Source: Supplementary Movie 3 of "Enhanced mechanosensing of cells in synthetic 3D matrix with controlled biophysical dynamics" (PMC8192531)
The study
The authors encapsulate human bone marrow-derived mesenchymal stem cells in 3D hyaluronic acid hydrogels held together by reversible host-guest crosslinks. They vary how quickly the crosslinks bind and unbind, and how the cell-adhesive RGD peptide is attached to the network, and examine cell behaviour.

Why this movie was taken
It shows one way of attaching RGD. The gel is pure HA-ADA (hyaluronic acid carrying adamantane, crosslinked by cyclodextrin-adamantane pairs, the short-lifetime type). RGD is grafted to cyclodextrin and held physically by the same reversible pairing (pRGD); the comparison gel has RGD attached covalently (cRGD). Live confocal time-lapse, single panel, 10x objective, in a chamber kept at incubator conditions. The methods give one image every 15 min for 24 h; the label reads 0-24 h, with no running clock. Cells appear green; the dye is not stated for this movie. Scale bar 200 µm. Some frames in the file are repeats.

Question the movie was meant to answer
What do the shape and arrangement of the encapsulated cells look like over the first 24 h in this gel, and do they change?

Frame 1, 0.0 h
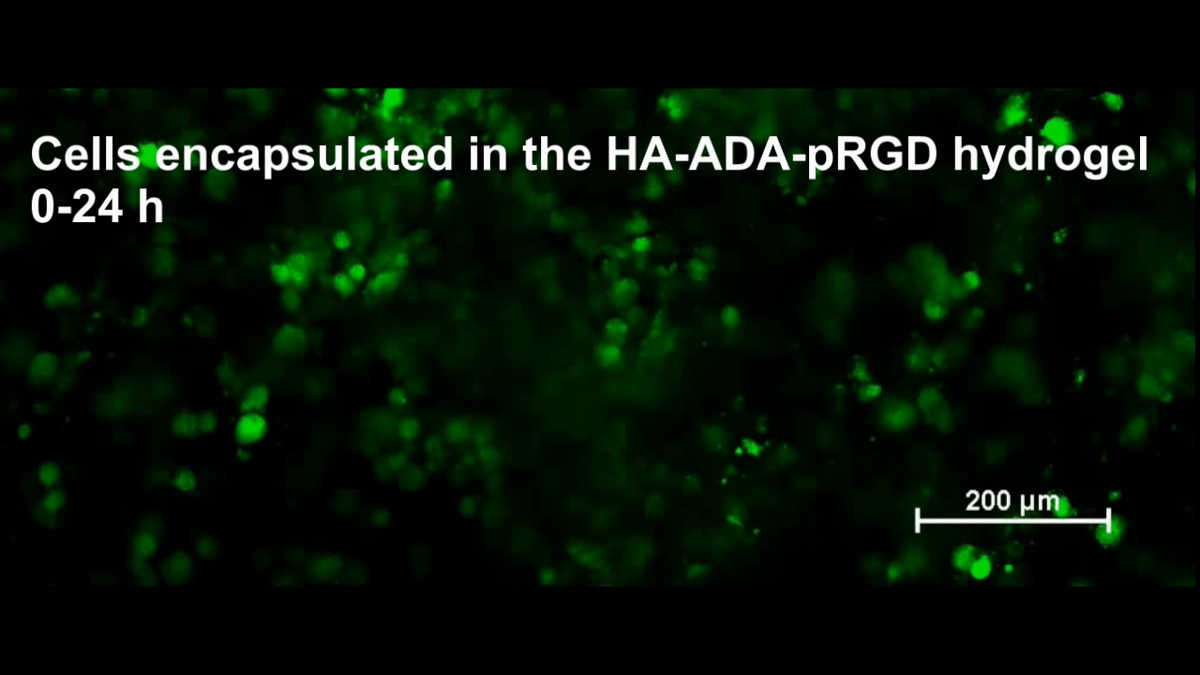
The mesenchymal stem cells have just been mixed into the gel and are still in the rounded state of cells lifted from a dish: nearly all in-focus cells are smooth spheres, roughly 15-30 µm across, with no clear protrusions. Blurred cells above and below the focal plane confirm that they are suspended in three dimensions.

On a firm adhesive surface, these cells bind RGD through integrins, link the integrins to actin through talin and vinculin, and pull with myosin; when the ligand resists, adhesions mature and the cell spreads. Here both the network and the RGD are held by cyclodextrin-adamantane pairs that continually separate and re-form. The fast exchange could let a cell push the matrix aside without degrading it, but a ligand tethered this way may slip free under load before an adhesion matures. The movie therefore probes whether cells can spread, move or gather when their anchor is as transient as the gel.

The cells are unevenly distributed, with several loose groups whose members seem to touch, although overlap in depth could exaggerate this. Such groups, already present at the start, probably reflect mixing or early cell-cell contact. A few small, granular bright clusters may be fragments of cells damaged during encapsulation; without a death marker, that remains a guess.

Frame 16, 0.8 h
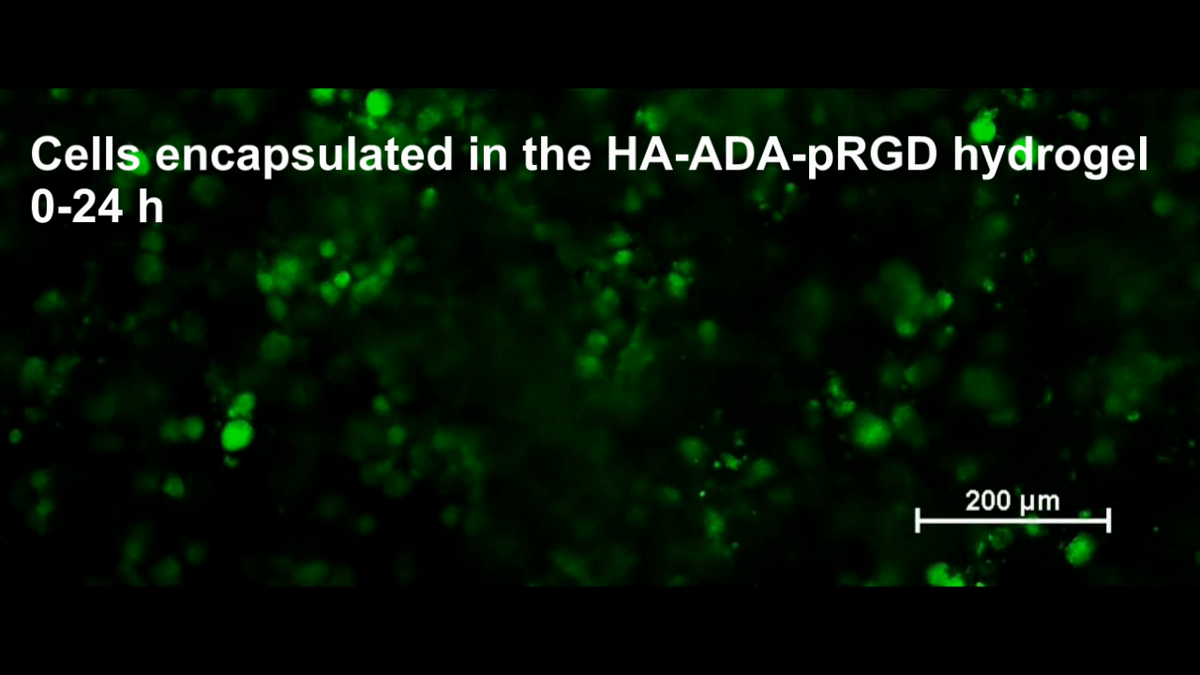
The mesenchymal stem cells are being carried along by their matrix, with no sign yet that they are crawling. Neighbouring cells, blurred cells at other depths and the granular clusters all shift in broadly the same direction, and the loose groups keep their members. The movement is uneven: cells on one side of the field travel roughly 10 µm and those on the other nearly 30 µm, so stage drift alone would not explain it. The gel is probably deforming slightly as its short-lived crosslinks rearrange, through settling or swelling after loading. Collective cell pulling is possible, but the cells show no protrusions that would support it.

Cell shape has hardly changed. Most cells remain round, and those that brighten or fade, including a large cell beside one group that becomes sharper, are probably shifting in depth as the gel moves. In other settings, mesenchymal stem cells can begin spreading on firm, RGD-bearing surfaces within an hour, but this is too early to say that pRGD fails to support adhesion.

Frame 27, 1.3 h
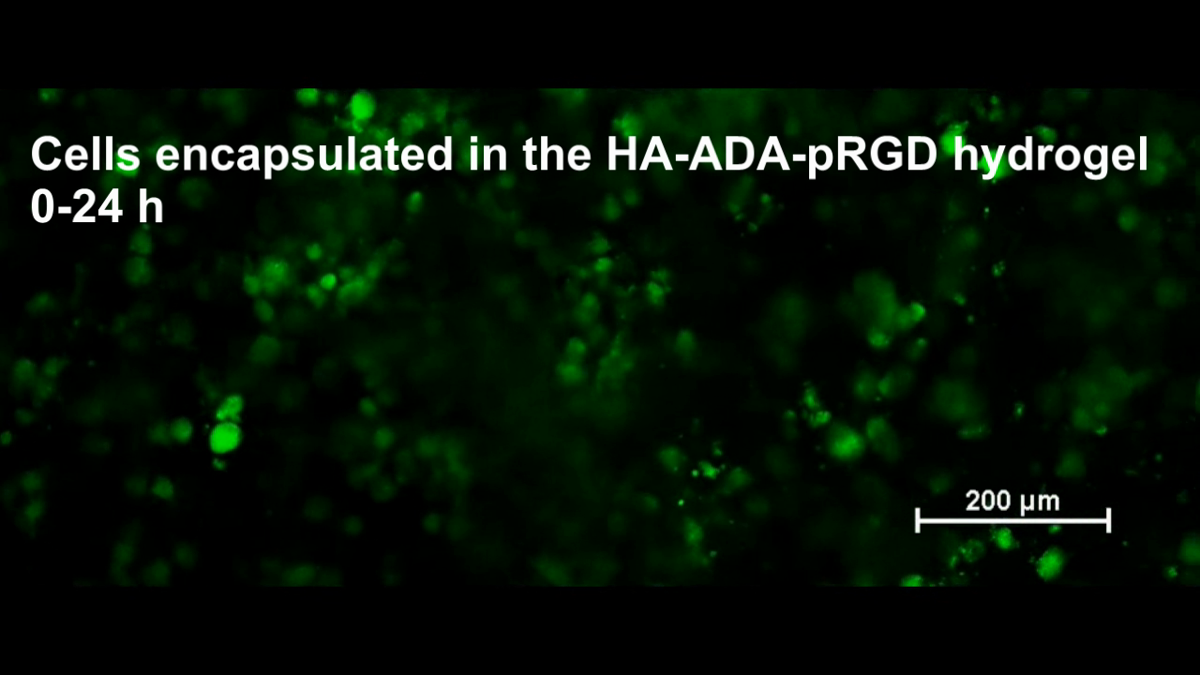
The gel is now carrying its mesenchymal stem cells faster, still as one deforming body, and active migration isn't needed to explain their movement. Over this half hour, round cells, blurred cells at other depths and the granular fragments, which cannot crawl, again move in one shared direction. Displacement rises from about 10-12 µm on one side of the field to 30 µm or more on the other, and the faster cells move toward the slower ones, so the matrix between them shortens by roughly 2%. The faster cells also slip further sideways, so the network is shearing or rotating as it shortens.

The far side now covers about 15 µm every 15 minutes, against 5-12 µm in the first hour. A network whose short-lived host-guest pairs let go under small, sustained stress should creep, but speeding up suggests that the load is growing or the gel is softening, for example as it warms. Settling, swelling or an edge of the gel flowing could supply the stress; the movie cannot separate these.

The cells themselves stay rounded, without clear protrusions, and the groups keep their neighbours. A few cells sharpen or fade, probably by shifting in depth. Nothing yet shows that integrins are gaining traction on pRGD.

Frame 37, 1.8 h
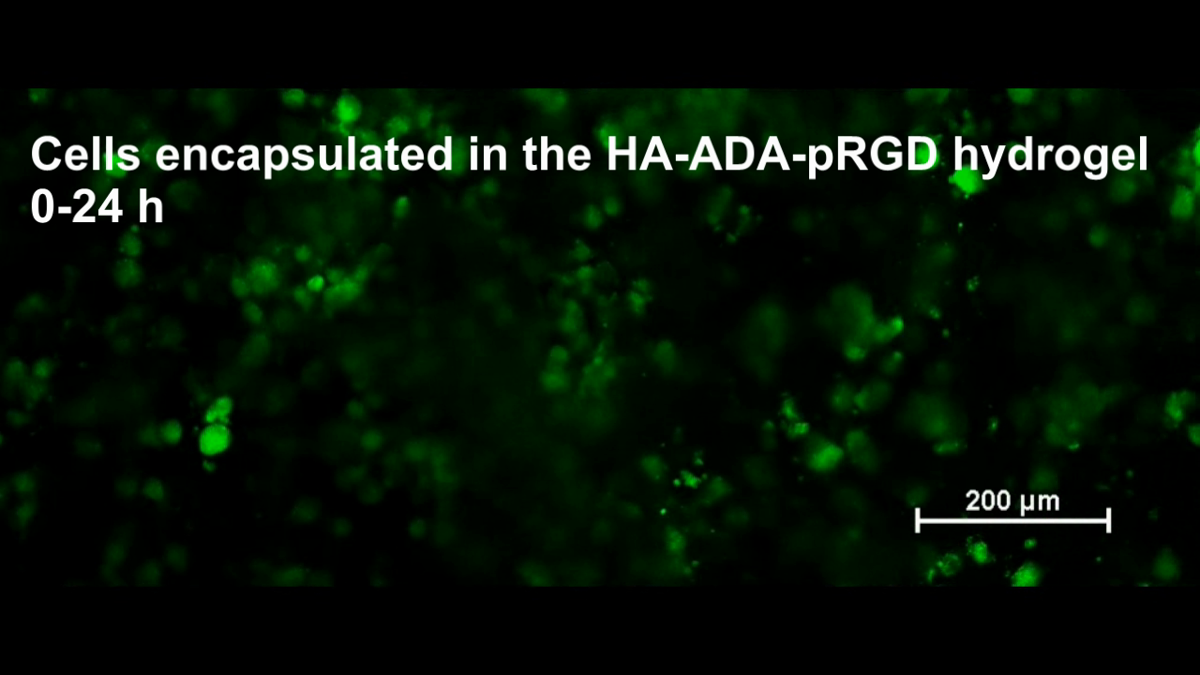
The hydrogel is still drawing its mesenchymal stem cells together passively, at about the same pace as before. The shift is about 10 µm at the slow side of the field and 30-35 µm at the far side, in similar steps, and blurred cells and granular fragments travel with their neighbours. The matrix shortens by roughly 2% along the axis of movement but hardly at all across it. The sideways part of the motion instead grows from almost nothing on the slow side to about 16 µm on the far side, so the network is shortening and shearing together, as if it were being dragged or flowing past a held region. Free swelling, suggested earlier, would push cells apart and is less likely; settling, local water loss or flow from an edge all fit. Summed cell traction remains possible but unsupported.

Bright cells appearing at the fast-moving edge have been carried into view, and one looks lobed, probably several touching cells. Elsewhere cells stay rounded, with no sustained protrusions, and existing groups keep their members. The deformation could bring cells closer without crawling, so any later clustering cannot be credited to migration or cell-cell adhesion alone.

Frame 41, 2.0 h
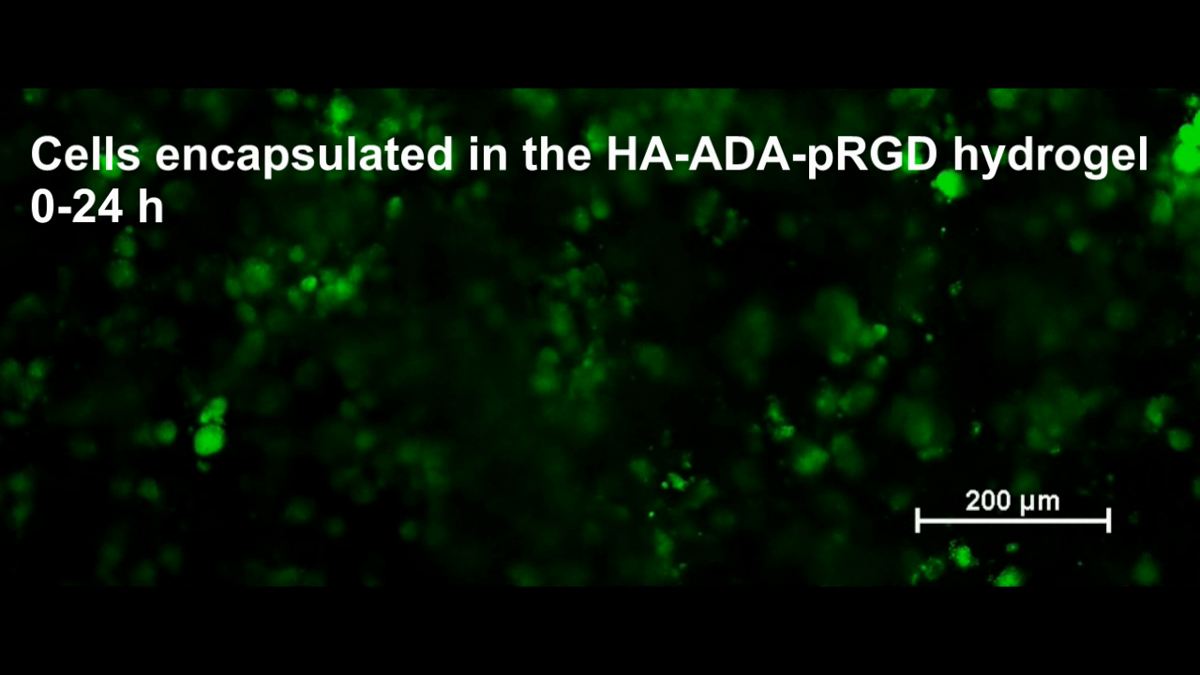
The gel carries its mesenchymal stem cells at its fastest pace so far, and no cell visibly crawls through it. In this shorter interval, cells at the slow side moved about 4-5 µm and those at the far side about 20 µm. The matrix shortens by roughly 1.5% along the axis of movement, again with no measurable shortening across it. Granular fragments keep their arrangement and move with nearby round cells, as expected if the reversible network is flowing under a stress that has not yet relaxed.

The far edge has brought in two bright, round cells pressed together, supporting the reading that the lobed shape there was several touching cells rather than a spreading one. They were carried into view, so they are not evidence of new clustering.

One bright cell carries a small nub that is nearly unchanged, perhaps a bleb or attached fragment. At two hours pRGD has still not produced visible spreading, though that remains early for cells in 3D.

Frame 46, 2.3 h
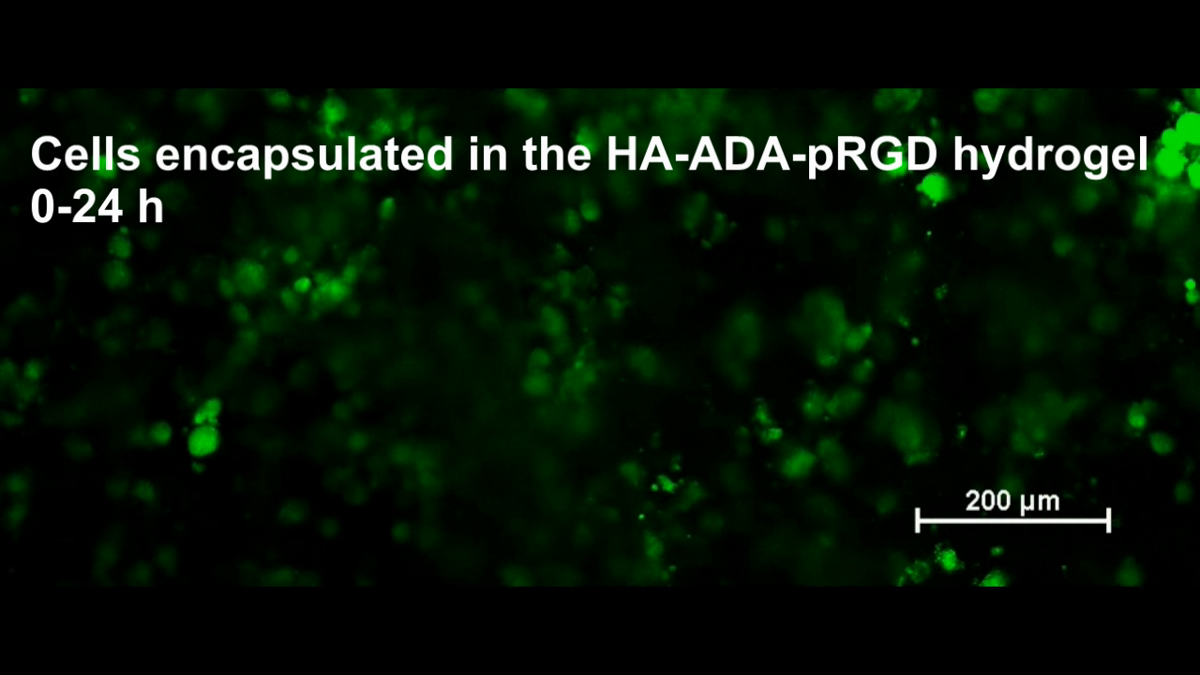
The gel is still shortening and carrying its mesenchymal stem cells passively, slightly more slowly than in the last step. Cells at the slow side shift about 4-6 µm in these 15 minutes and those at the far side about 16-18 µm, a shortening of a little over 1% along that axis and none that can be measured across it. Blurred cells, sharp cells and granular fragments follow the same smooth gradient, so the short-lived crosslinks are probably still yielding under stress.

The flow has brought more of a packed aggregate into view: the two touching cells now prove to be part of a cluster of at least four bright round cells, with a separate touching pair nearby. Because they arrived together, they probably associated outside the field or during mixing.

The nub persists in the same place on its cell. Blebs usually retract within minutes, so an attached fragment or small neighbour is likelier. No cell visibly spreads.

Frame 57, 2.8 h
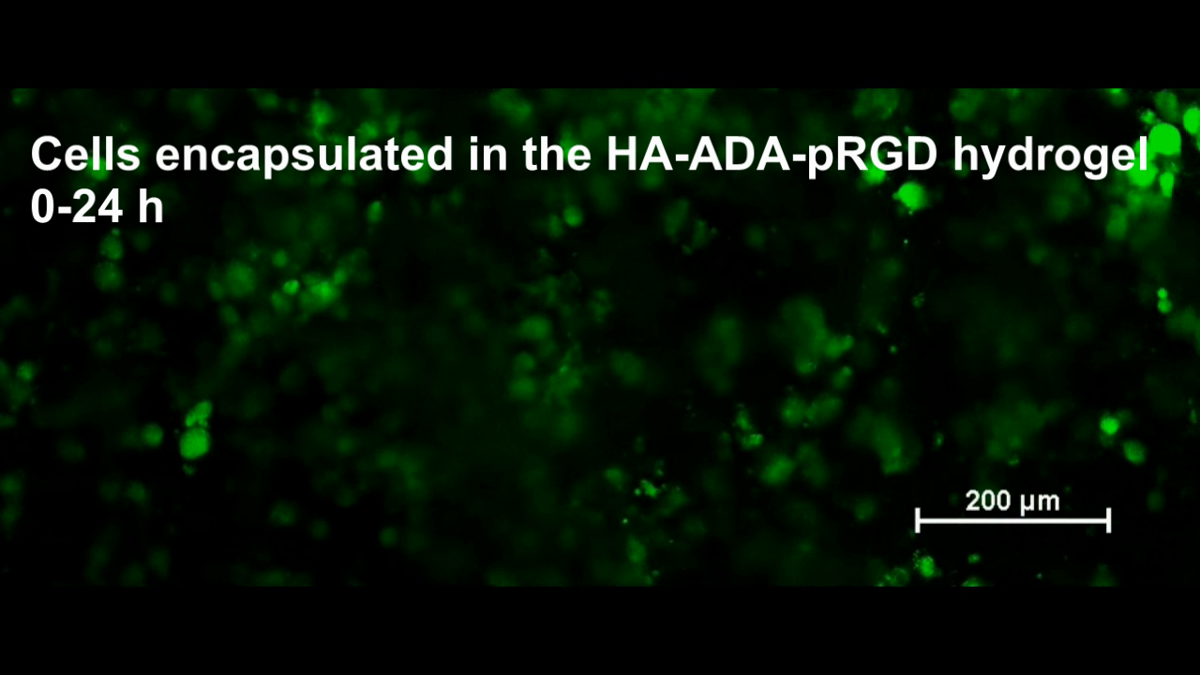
The gel is still contracting around its mesenchymal stem cells and carrying them inward; no cell visibly crawls or spreads. Cells at the slow side move about 10 µm and those at the far side about 30 µm, so the matrix shortens by another 2% or so along that axis. Fragments and blurred cells follow the same gradient, and the touching pair keeps its spacing. The far-side steps look slightly smaller than before, perhaps because stress is beginning to relax, but repeated frames make the exact rate uncertain.

More of the bright aggregate has been carried in, revealing a large round cell and a smaller tapered neighbour about 25 µm long. Because the field edge previously cut off that neighbour, its taper cannot be called new spreading. Crowding could squeeze it, or it could be overlapping another cell; early elongation is possible if the shape lengthens over coming frames. Elsewhere cells remain rounded, so pRGD engagement still has no visible effect on shape.

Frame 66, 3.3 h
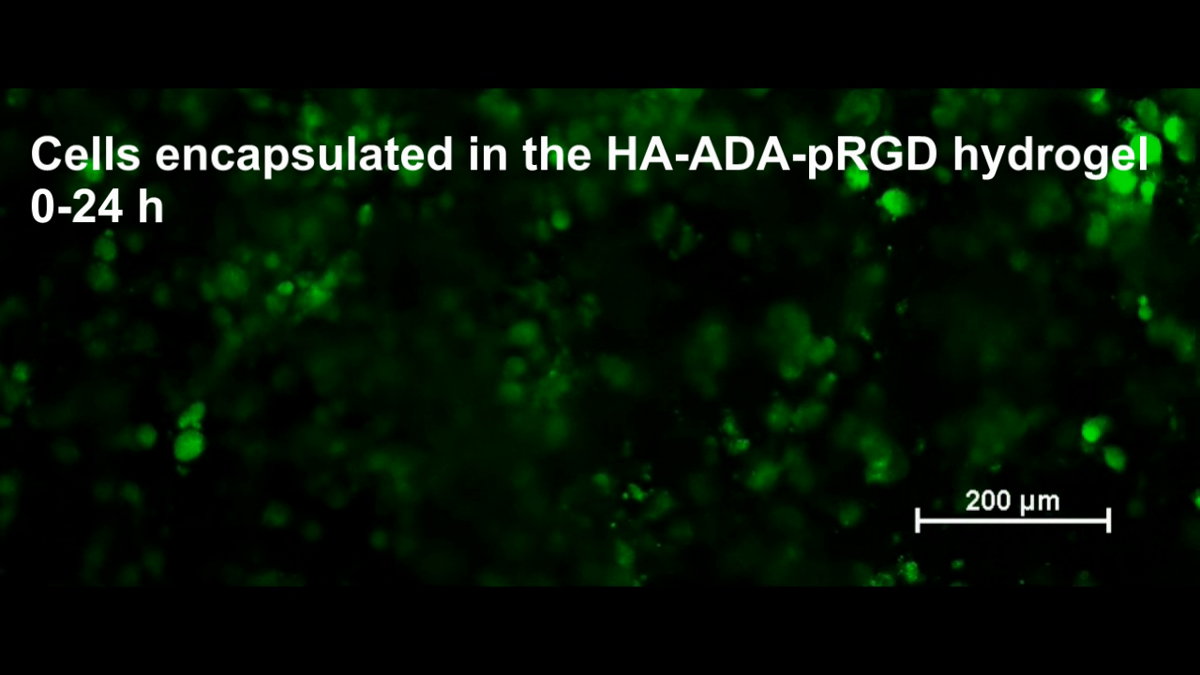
The gel is still shortening around its mesenchymal stem cells and carrying them inward, but its creep is slowing, with no cell visibly crawling or spreading. Cells at the slow side move about 5-7 µm and those at the far side about 20 µm, so the matrix shortens by roughly another 1.5% along that axis, with almost none across it. The far-side steps fall to about 11 and then 8 µm, from 13 µm just before, so the relaxation I suggested at 2.8 h gains support. Stress in the network is probably starting to dissipate as its short-lived crosslinks exchange.

The tapered cell in the aggregate has not lengthened while being carried further into view, which weakens early spreading and favours crowding or overlap. Another round cell enters beside it with the flow. The touching pair stays together, and a nearby round cell brightens, probably by moving into focus. pRGD still has no visible effect on cell shape.

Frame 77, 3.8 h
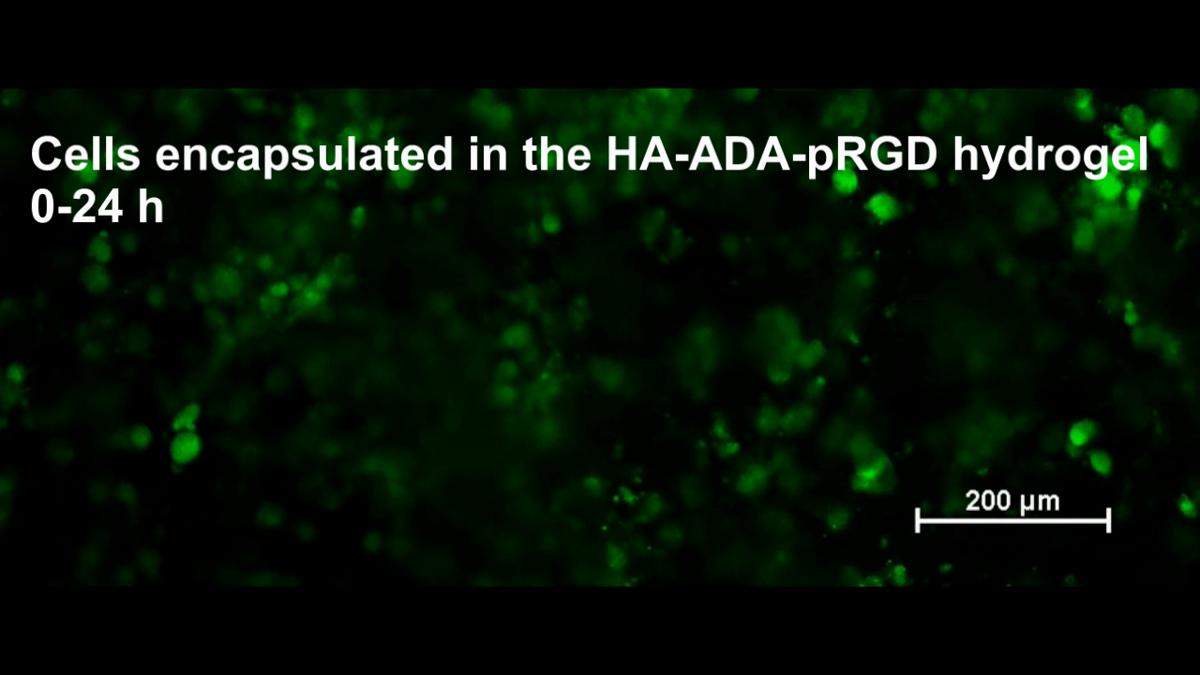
The gel is still shortening around its mesenchymal stem cells and carrying them inward, and its creep continues to slow. Cells at the slow side move about 5 µm and those at the far side about 15 µm, a shortening of roughly 1% along that axis, compared with 1.5% in the last interval. The far-side steps are about equal, at 7 µm each, less than half their size at 2 h. Stress in the reversible network is therefore probably relaxing. Shortening across the main axis remains too small to matter.

The tapered cell keeps its length and its place in the aggregate, and a small touching pair below it keeps its spacing and outline while being carried. Cells actively pulling themselves together should change these arrangements, so passive transport remains the better explanation. The flow also brings in another bright cell and some granular debris. pRGD still has no visible effect on cell shape.

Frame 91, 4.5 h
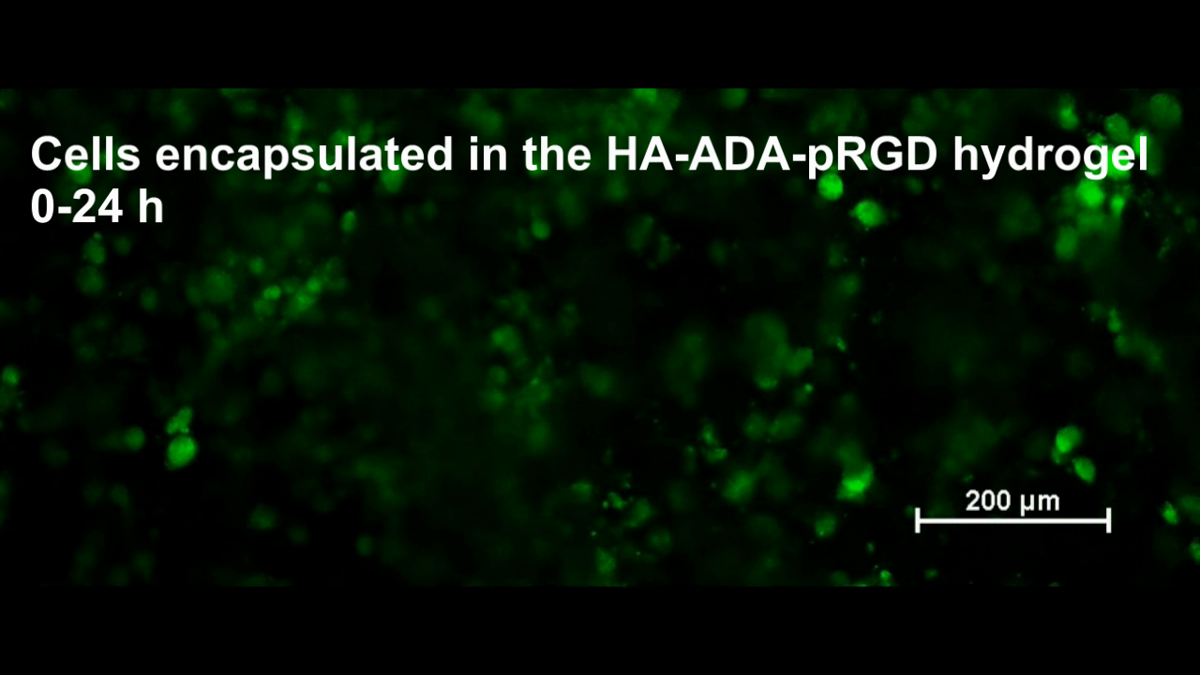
The gel is still shortening around its mesenchymal stem cells, and its creep now appears to be slowing. Over this longer interval, cells at the slow side move about 4-6 µm and those at the far side about 16-18 µm, only slightly more than in the previous half hour. The far-side steps are about 5-6 µm, compared with 7-8 µm before, with one pause that is probably a repeated frame. This strengthens the case for stress relaxation, as expected when short-lived crosslinks rearrange until little load remains.

Shortening along the main axis is roughly 1%. Blurred cells move with sharp ones, and the far-side pair and the aggregate keep their arrangement, so transport still looks passive. One cell in the central group becomes markedly brighter, and the upper member of the far-side pair looks more evenly bright, without new protrusions; both are probably shifting in depth. After 4.5 h, pRGD has still not produced visible spreading, which fits weak traction on a slipping ligand but cannot prove it.

